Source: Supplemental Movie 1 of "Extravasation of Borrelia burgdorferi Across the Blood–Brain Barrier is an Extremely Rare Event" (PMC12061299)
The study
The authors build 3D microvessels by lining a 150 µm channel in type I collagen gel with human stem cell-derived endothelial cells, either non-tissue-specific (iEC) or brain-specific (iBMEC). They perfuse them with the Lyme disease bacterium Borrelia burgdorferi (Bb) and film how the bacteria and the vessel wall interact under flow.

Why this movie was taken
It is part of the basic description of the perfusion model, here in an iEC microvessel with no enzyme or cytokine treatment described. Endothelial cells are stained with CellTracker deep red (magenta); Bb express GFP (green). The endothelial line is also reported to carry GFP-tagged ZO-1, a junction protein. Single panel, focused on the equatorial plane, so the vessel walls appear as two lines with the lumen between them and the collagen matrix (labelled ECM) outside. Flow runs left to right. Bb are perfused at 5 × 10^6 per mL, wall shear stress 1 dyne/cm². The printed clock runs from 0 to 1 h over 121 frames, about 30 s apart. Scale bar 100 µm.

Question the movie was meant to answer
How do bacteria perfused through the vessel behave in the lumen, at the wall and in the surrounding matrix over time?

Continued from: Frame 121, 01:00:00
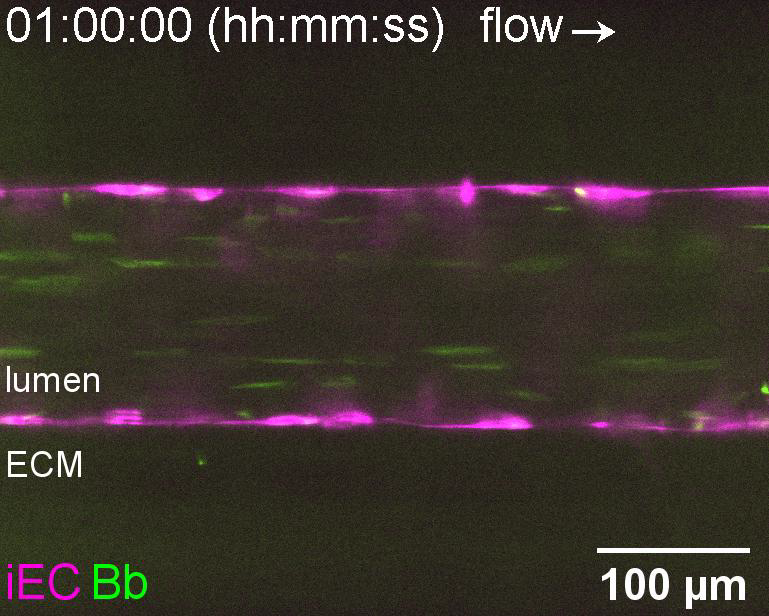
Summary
A single iEC layer separates perfused medium from collagen, and the fate of *Borrelia* depends on the balance between shear and adhesion at that layer. Flow is not steady. Streaks emerge, then shorten and brighten from about 24:00 to 37:00 as bacteria slow, vanish within 30 s at 37:30 when fast flow returns, then reappear and shorten again to mostly 25–45 µm at 01:00:00. Average GFP signal in the lumen does not rise as streaks multiply, so they report speed more than bacterial number.

About ten bacteria very probably rest on the walls for a minute or more. Several creep or step 15–20 µm downstream before disappearing. The clearest, held by its upstream end, stays from 29:30 to 41:00 and swings flat against the wall at 37:30.

Rods or spots very probably representing bacteria appear in collagen from 34:30 onward, most crisply at 37:30, 45:00, 48:30 and 58:30–01:00:00, on both sides of the vessel. The lining persists, but a weakly stained stretch on one wall widens to about 30 µm.

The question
The movie answers much of the question. In the lumen, bacteria are carried with the flow. At the wall, they adhere reversibly, for under a minute to more than ten minutes, and often slide; most of the longer stops begin while flow is slowing. Abrupt arrival, sliding and bending argue against ZO-1 borders, and the authors' polar-plane movie of this vessel shows perinuclear rather than border signal in endothelial cells. It also shows several attached bacteria at once, so the equatorial plane samples only a few. In the matrix, bacteria are seen repeatedly from 34:30, but no crossing is followed. One plane every 30 s cannot establish adhesion rates, routes or whether matrix numbers rise.

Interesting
Attachment seems to follow the flow. Several bacteria settle between 24:00 and 33:00, and the return of fast flow at 37:30 coincides with one loss and one reorientation. Slower flow may allow more tethering, or simply make slow bacteria visible. Confidence is good that flow changes, moderate that it governs adhesion; record pressure and step shear while counting arrivals and releases.

GFP rods or spots recur at the elongated cell's downstream tip (31:30–41:30, 48:30–49:30), where the cell draws back and CellTracker signal thins. This may be a favoured exit, but the thinning mostly follows the first sightings, and stretched cytoplasm and a gap look alike. In mouse skin most escapes were at junctions (PMC2408724), whereas a cultured microvascular monolayer supported passage through cells (PMC11792520). Confidence is good that bacteria are in the matrix, low about the route; use fast volumetric imaging with a separately coloured junction marker, a permeability tracer and non-motile mutants.

Several endothelial cells end roughly 10–25 µm upstream, including the compact body by about 18 µm, while one near the upstream end of the opposite wall does not. Unequal displacement suggests migration against flow beyond stage drift, as known in other endothelia (PMC4798962). Confidence is moderate; track nuclei against collagen beads with flow on, off and reversed.

